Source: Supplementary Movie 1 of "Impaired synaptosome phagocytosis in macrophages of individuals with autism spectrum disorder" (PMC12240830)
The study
The authors take CD14+ monocytes from the blood of adults with autism spectrum disorder (ASD) or typical development (TD), differentiate them for 6 days into macrophages with GM-CSF or M-CSF, and test how they handle synaptosomes purified from human iPSC-derived excitatory neurons.

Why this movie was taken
It is one of eight example movies of the assay, covering both macrophage types from one TD and one ASD person. This one shows GM-CSF macrophages from a TD person (TD19 in the supplement; the related figure legend says TD12). It is a single phase-contrast view (printed label: Ph), 20x objective. The synaptosomes carry pHrodo Red, a dye that brightens in acidic compartments, but its fluorescence is not shown in this channel. Filming began immediately after synaptosomes were added, at 37 °C, one image every 9 min for 90 min (11 frames). Printed scale bar 10 µm; no clock.

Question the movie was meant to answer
How do these macrophages look and behave while exposed to synaptosomes, and do they take them up?

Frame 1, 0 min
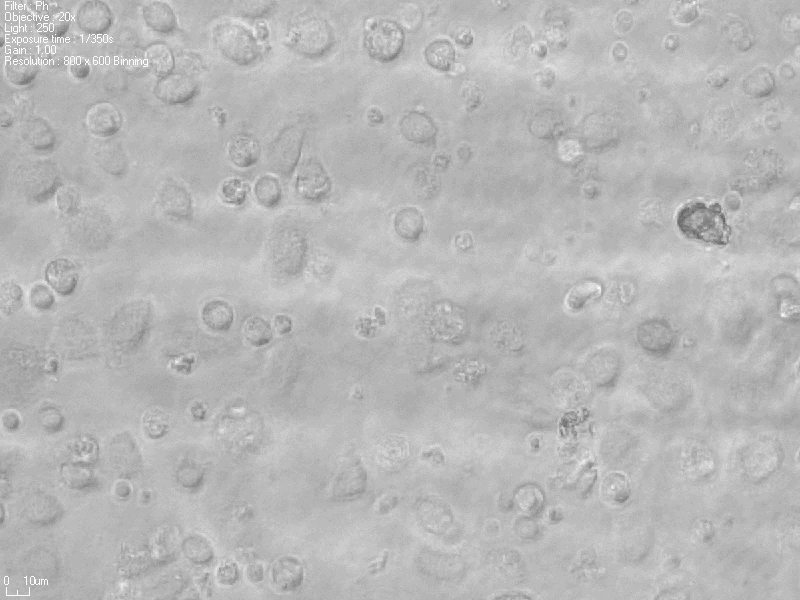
These are human blood monocytes that six days of GM-CSF have turned into macrophages, cells built to find, engulf and digest particles. Their prey here is synaptosomes, pinched-off and resealed nerve terminals purified from iPSC-derived excitatory neurons. In other work, macrophages and microglia bind such material through surface receptors, wrap it in actin-driven membrane and pass it into phagosomes that acidify as they fuse with lysosomes. That acidification would brighten pHrodo, but this channel shows only shape, granularity and movement, so the experiment can be followed here as contact and behaviour, not as confirmed digestion.

At the moment of addition the population is mixed and mostly unpolarised. Many cells are round or oval, roughly 12 to 18 µm across, with granular cytoplasm; a few are flatter and tapered, suggesting firmer adhesion and spreading. Smaller smooth spheres and ragged granular bodies lie among them, probably shrunken or dying cells and debris. The dark, rough-edged mass of about 20 µm could be an aggregate, a dead cell or a heavily loaded macrophage; one frame cannot decide. Single synaptosomes, typically about a micrometre or less, would be hard to resolve at 20x, so uptake cannot be judged yet.

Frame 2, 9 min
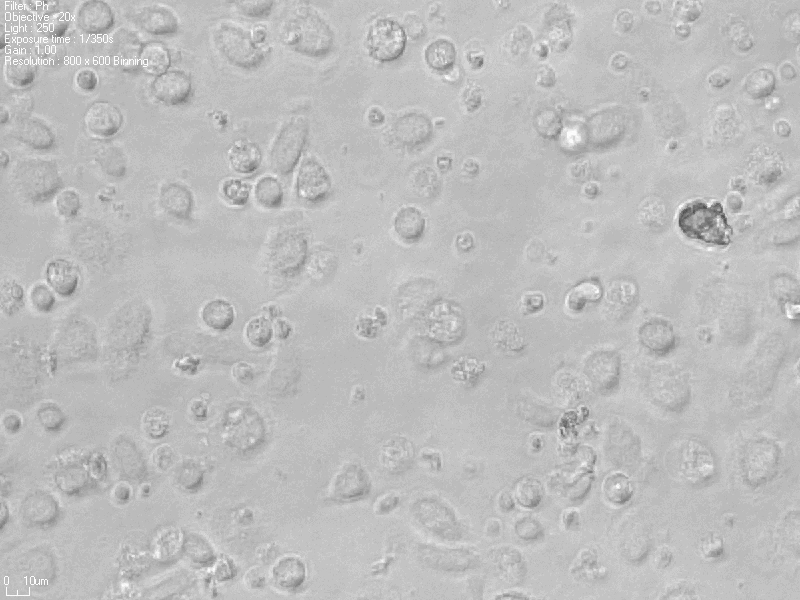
The macrophages mostly hold their positions while a minority begin to change shape, as expected of adherent cells making slow actin-based adjustments rather than migrating quickly. A round cell in the upper middle has become broader, with a tapered side, and the larger cell beside the bright sphere now looks more oval. The image also became more even and sharper, so some of this apparent spreading may be improved visibility.

Several small bodies appear in spaces that looked empty, including one near the bean-shaped body. They probably settled out of the medium after the addition; at several micrometres they are too big for single synaptosomes and could be clumps or cell debris. The bright sphere lies against two cells, but it was already close to them and no membrane is seen closing around it, so this is contact, not uptake. The dark mass keeps its jagged outline, which favours an aggregate or dead cell over an active macrophage.

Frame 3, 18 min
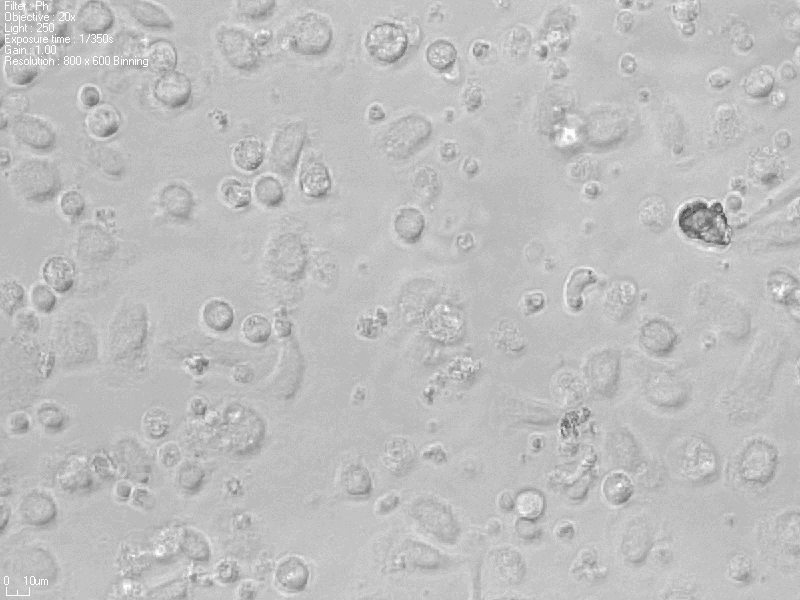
The macrophages are now more active, with several reshaping where they stand and a few making new contacts with nearby bodies. The upper-middle cell, tapered earlier, has lengthened into a slanted oval, and a low, curved cell left of centre stands out more clearly, both consistent with actin-driven spreading. Change runs both ways: the triangular cell beside the left-hand cluster has become rounder, so this is not a uniform response to synaptosomes.

At upper left, a small dark sphere has moved about 7 µm to touch a round macrophage that stayed put; it may have been drawn in or simply have drifted. Near the bottom, a flat macrophage shifts its body about 10 µm and meets a short curved rod of debris that lay beside it. Near the centre, a compact granular body keeps its form while ragged fragments settle next to it. The bright sphere has become irregular where the left-hand cell overlaps it, which could mean early wrapping, collapse or a focus change.

The matched pHrodo recording of this field (Supplementary Movie 2) shows its first bright foci now, near the edge of an oval macrophage at the top and of a round one beyond the bean-shaped body. Uptake into acidic compartments has probably begun there, although phase contrast shows no engulfment in either cell.

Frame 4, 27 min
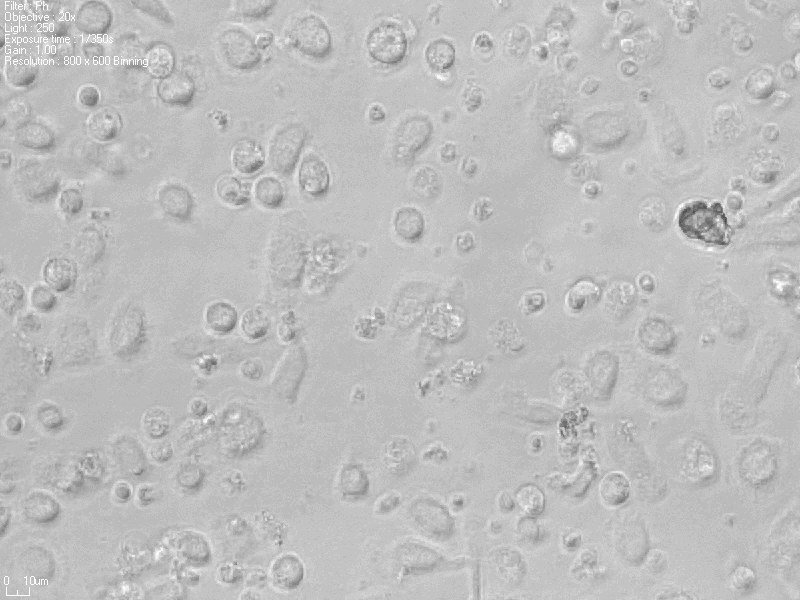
The macrophages keep remodelling in place, by retraction as well as extension, and clumped material now lands on or beside two flat ones. At lower right, a patch of granules appears over the upper edge of a flat, faint macrophage. In the matched pHrodo recording this patch glows where there was no signal one interval earlier, so it probably carries synaptosomes. Left of centre, a coarse clump arrives over the faint granular cell beside another flat macrophage and also glows weakly. Neither glow separates material just enclosed from a dense clump lying on the surface.

The upper-middle cell, elongated at 18 min, pulls into a shorter teardrop with a granular lower end, while the flat cell near the bottom draws out a clearer tapered process and keeps the debris rod against its opposite side. The curved cell left of centre straightens and broadens. The bean-shaped body curls into a compact crescent, either by contracting or by tipping over.

The bright sphere is round again, so its earlier irregularity was not progressive wrapping or collapse. The small sphere at upper left now seems slightly apart from its macrophage, which favours loose contact over capture. No complete engulfment is visible in phase contrast.

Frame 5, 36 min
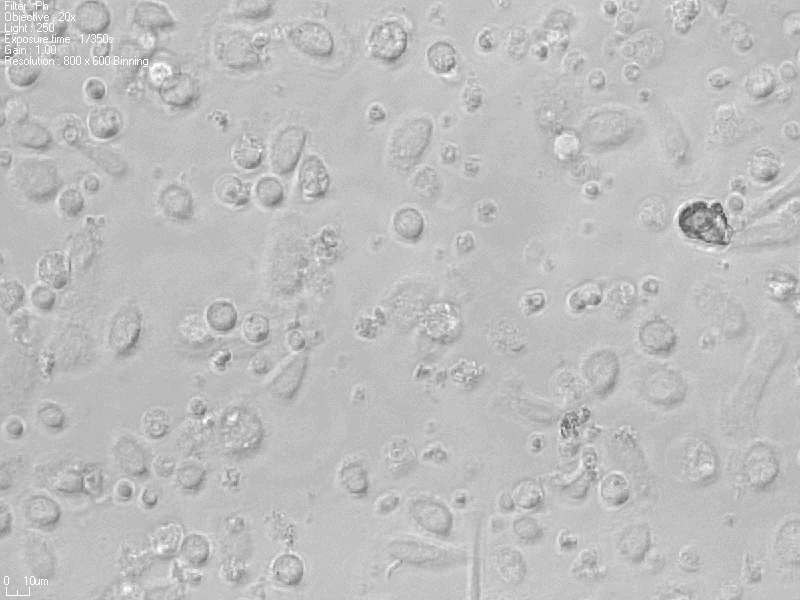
The macrophages keep reshaping on the spot, and some changes reverse, which suggests cycles of protrusion and retraction rather than steady polarisation. The upper-middle cell, a teardrop at 27 min, re-expands into a broad oval. Near the bottom, the tapered macrophage flattens and lengthens, with the curved debris rod, about 9 µm long, still held against its lower edge.

At upper left, the round granular cell that already touched a macrophage turns bright, seems to shrink from about 12 to 10 µm and slides about 6 µm onto it. Its size makes it a neighbouring cell, probably dying, rather than a load of synaptosomes. In the matched pHrodo recording it stays dark, while the macrophage beneath glows. Near the bottom, a strand of granular debris reaches the top of another macrophage, which could be capture or drifting material lodging there. The small dark sphere at upper left has moved a little farther from its neighbour, again arguing against firm binding.

Left of centre, the coarse clump comes away from the faint granular cell, which remains intact, and its pieces reach the edge of the flat macrophage. These pieces hold brighter pHrodo spots than the cell body. At lower right, the glowing granules stay with the flat macrophage, so both cells are probably handling synaptosome-rich clumps.

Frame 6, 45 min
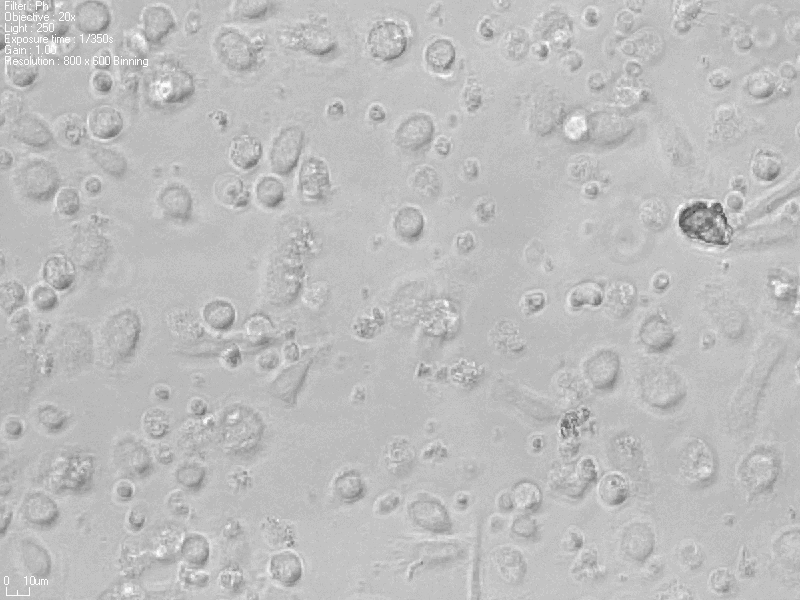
The macrophages continue to remodel in place, and two flat ones now hold granular clumps over their surfaces. Left of centre, the loose clumps line one side of the flat cell, and the matched pHrodo recording shows its brightest spot within them plus a fainter glow through the cell. At lower right, the glowing granules have moved from the upper edge farther over their flat macrophage. Both fit capture of synaptosome-bearing material that is partly acidified, though phase contrast cannot place it inside.

At upper left, the bright granular neighbour now overlaps the macrophage so far that it looks enclosed. The pHrodo signal sits in the macrophage body to one side of the bright material, which argues for two overlapping cells rather than engulfed synaptosomes.

Near the bottom, the flat macrophage shifts about 10 µm, leaving fine strands on the side it left, probably retraction fibres, and the debris rod moves with it, so the rod is attached. The tapered cell left of centre becomes a sharp-cornered triangle with a thin process, while the upper-middle cell contracts into a compact oval.

The debris strand near the bottom has separated from its macrophage, which argues against capture there. The bright sphere, about 11 µm across and so of cell size, has shifted about 8 µm to sit between its two neighbours, still unenclosed.

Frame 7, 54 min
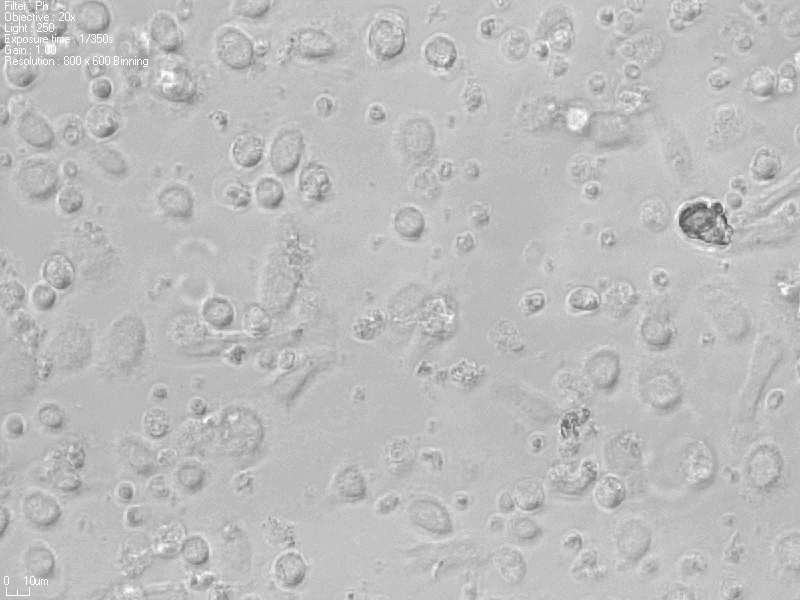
The macrophages keep spreading and contracting in place, without a shared direction, while uptake widens in cells that phase contrast barely distinguishes. In the matched pHrodo recording, bright foci appear in a round macrophage in the lower middle and an oval one at the lower right. A small clump lies beside the oval cell but is itself almost dark, so visible contact and acidified cargo need not coincide.

The upper-middle cell, compact at 45 min, becomes a broad, pale oval, consistent with flattening onto the substrate, yet glows only weakly; reshaping is therefore no guide to uptake. The triangular cell left of centre narrows its body while its process widens, probably by local adhesion turnover. The flat cell near the bottom slides again and the debris rod stays attached.

The flat cell left of centre still has glowing clumps along one side. At upper left, the bright neighbour sits at the edge of its macrophage as the cell body reshapes, as expected of overlap.

Near the lower right, a granular body has become a curved, cup-like form without a clear pHrodo signal, so it may be a cell folding or dying. The crescent-shaped body has closed into an oval, which shows that such curvature can be temporary. The bright sphere remains unenclosed.

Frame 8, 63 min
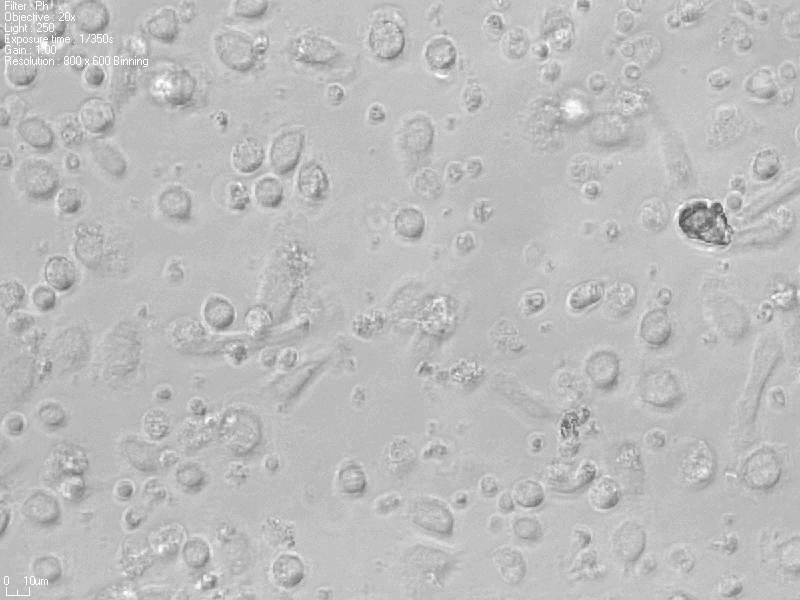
The macrophages are still remodelling in place, and several now form corners or tapered ends, consistent with local actin-driven protrusion and adhesion. In the left-hand cluster, an oval cell draws out a pointed end while its granular neighbour becomes a smoother oval. The triangular cell left of centre narrows further into a spindle. The upper-middle cell regains a clearer outline and a tapered lower side, another reversal.

The flat cell near the bottom fans out, still carrying its debris rod, and in the matched pHrodo recording a bright focus appears in its body. A long, thin cell under the flat cell left of centre also starts to glow. Both had been faint for nearly an hour, so macrophages in this field begin to acidify cargo at very different times.

The flat cell left of centre keeps its clumps, now mainly at its upper end, where its brightest pHrodo spot lies. At lower right, granules on the flat macrophage have moved from its edge to nearer its centre with their glow. At upper left, the bright neighbour still overlaps one side of its macrophage.

Farther left, a rounded body with a distinct rim appears over a faint granular cell; it could be that cell rounding up or another body landing on it. The bright sphere blurs between its neighbours, which could be overlap, breakdown or defocus.

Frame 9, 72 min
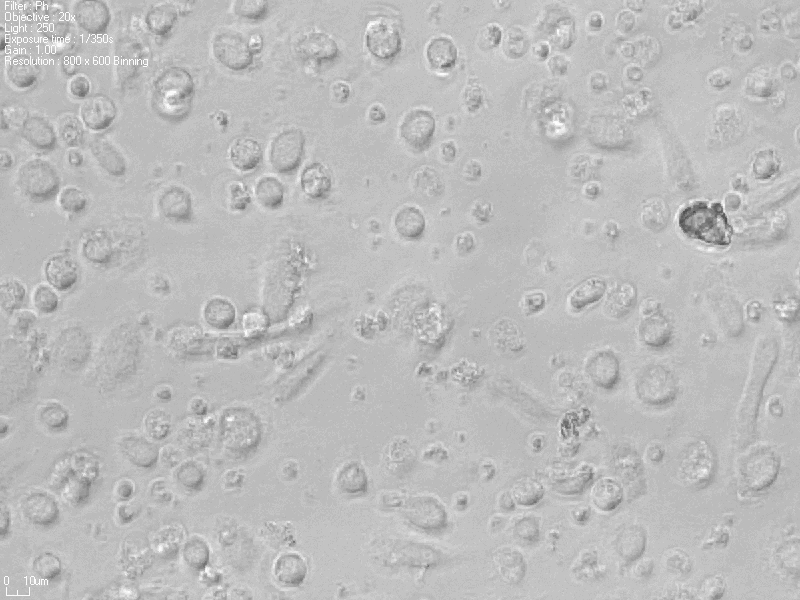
The macrophages keep cycling between protrusion and retraction. At upper left, the bright material shifts from the macrophage's side to its lower edge within one interval while the cell body stays nearly in place, and a rim now borders it below. The matched pHrodo recording places the glow in the upper, round macrophage and little in the bright material. This is therefore best read as a neighbouring cell rotating or sliding beneath or over the macrophage, not as cargo being wrapped.

The long, thin cell left of centre brightens clearly along its length, strongest toward one end, while the round cell touching it stays almost dark. That contrast suggests active uptake by the long cell, although its cargo is too fine to see in phase contrast. The flat cell above it still carries clumps along its edge, with a pHrodo spot among them and fainter signal through the body. At lower right, the granules and their glow lie over the middle of the flat macrophage.

The bright sphere now appears as bright granules inside a rimmed body over its left-hand neighbour, which could mean engulfment, breakup or overlap. The lower-right cup has lost its open gap and become a granular mass, either by closing or by collapsing. Elsewhere the pointed cell in the left-hand cluster rounds off, and the upper-middle cell becomes compact again.

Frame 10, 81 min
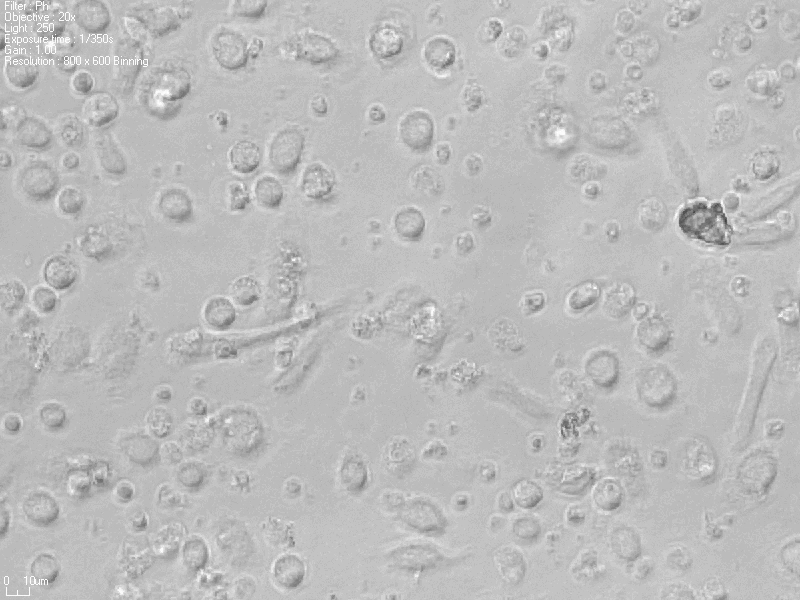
The macrophages still spread and contract in place, and acidified cargo keeps building up in some of them. In the matched pHrodo recording, the long, thin cell left of centre brightens again, and a new bright spot appears in a round, granular macrophage near the top that had glowed only faintly. Neither gain is announced by a visible engulfment.

At upper left, a sharp cleft forms between the macrophage and the bright lobe below it. The pHrodo signal stays on the macrophage side, so the cleft is probably the boundary between two overlapping cells rather than a membrane fold around cargo.

On the flat cell left of centre, clumps that lined one edge now lie farther over its surface in two groups. Rearward flow of surface actin could carry bound debris this way, but loose sliding is also possible. Just below it, the bright body resting on the long cell is gone and a granular sphere lies about 15 µm away; if they are the same object, it was a loosely attached cell-sized body.

Near the bottom, the fanned cell becomes a spindle with processes at both ends, consistent with stronger adhesion, and still holds the debris rod at its lower edge. The former bright sphere's granules remain over its left-hand neighbour, but the rim has faded, weakening the case for engulfment.

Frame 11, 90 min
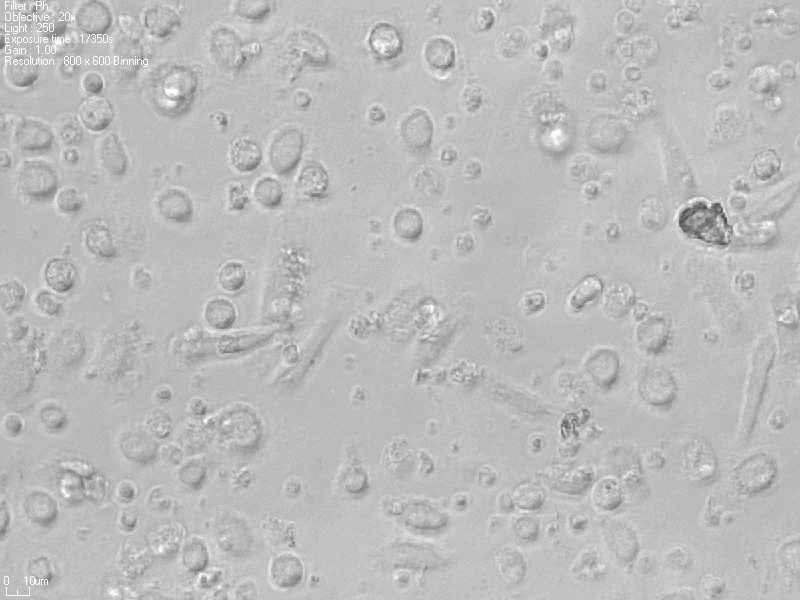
The macrophages finish as they began, remodelling in place, but some now contain far more acidified cargo than others. The long, thin cell left of centre shortens, consistent with its tip detaching and retracting, while its pHrodo signal in the matched recording rises further. Its cytoplasm gathers into a shorter body, which concentrates the signal; the total also rises, so concentration alone is not enough. Round cells beside it stay almost dark.

At upper left, the cleft is gone and a round body about 13 µm across lies inside a wider rim. That body has the size of the original macrophage and holds the pHrodo glow, whereas the bright spots below it glow much less. It is therefore the macrophage overlapping another cell, not a swallowed load.

The flat cell left of centre extends as a clearer sheet, with its clumps again in a column along one side, and its pHrodo signal now outlines much of the cell body rather than only the clumps. Part of the material has probably entered, while the rest stays bound. At lower right, the granules have reached the far edge of the flat macrophage with their glow. A granular sphere near the long cell shifts about 8 µm, and the upper-middle cell tapers again.

Over 90 min these macrophages changed shape without travelling far. Phase contrast alone shows binding; the matched pHrodo channel supports uptake in a subset.

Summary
GM-CSF macrophages find particles with actin-driven edges, bind them through surface receptors and, in other work, wrap them into phagosomes that acidify. At 0 min, most cells here looked round or oval, with a few tapered, among debris and smaller, possibly dying bodies. From 9 to 90 min, the macrophages mostly stayed in place while some spread, tapered and contracted, often reversing; many round cells changed little. A subset became or remained long and thin, clearest at 72 to 90 min.

Contacts were mixed. A debris strand touched one macrophage at 36 min and separated by 45 min, whereas a flat cell near the bottom carried a debris rod from about 18 to 90 min. Granular clumps reached two flat cells, at lower right at 27 min and left of centre at 36 min, and stayed. The upper-left macrophage's bright "load" was most likely a neighbouring round cell sliding over it from 36 min. In the matched pHrodo recording of this field (Supplementary Movie 2), strong foci went from none at 0 and 9 min to two at 18 min and about thirteen at 90 min.

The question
This phase-contrast movie answers how the macrophages look and behave: varied in shape, mostly stationary, locally motile, and able to hold material for tens of minutes. The frames at 27, 45, 72 and 90 min show this best. Without a no-synaptosome control, the motility cannot be attributed to synaptosomes.

Alone, it does not show uptake, because single synaptosomes are too small to follow. The matched pHrodo channel supports uptake by a subset: signal starts at 18 min in two cells, fills the top oval macrophage by 63 min and grows late in others. Labelled bacteria outside macrophages gave no pHrodo signal in another system (PMC5012892), which favours internal, acidified cargo. Weak diffuse glow, and glow in clumps lying over a cell, remain ambiguous without optical sections.

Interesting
First, the contacts that look most like engulfment are not the ones that glow. The bright material at upper left stays nearly dark while the macrophage under it glows, and the strongest cell, an oval one near the top, shows no phagocytic cup. Synaptosome uptake is probably by particles below this resolution. I am confident of the mismatch, less of its cause. Fast confocal stacks with a membrane dye and a pH-independent synaptosome label would test it.

Second, uptake is uneven in amount and timing. Foci start at 18 min in two cells, at 54 min in others and at 63 min in a long, thin cell that becomes one of the brighter cells by 90 min, beside round cells that stay almost dark. Differences in receptors, adhesion, viability or local supply could explain this. I am confident of the heterogeneity, not of a link to shape, since some round cells are also strong. Tracking many cells with live/dead and subset markers would decide.

Third, clumps on the two flat cells carry pHrodo signal. At lower right, granules and glow travel together about 20 µm, from one edge of the cell to the other between 27 and 90 min, part of it with the cell's own movement. Left of centre, the glow later spreads through the cell while clumps remain at its side. Binding and partial uptake both fit; I am moderately sure of binding and unsure of the fraction inside. Inside/outside staining with actin or acidification inhibitors would separate them.

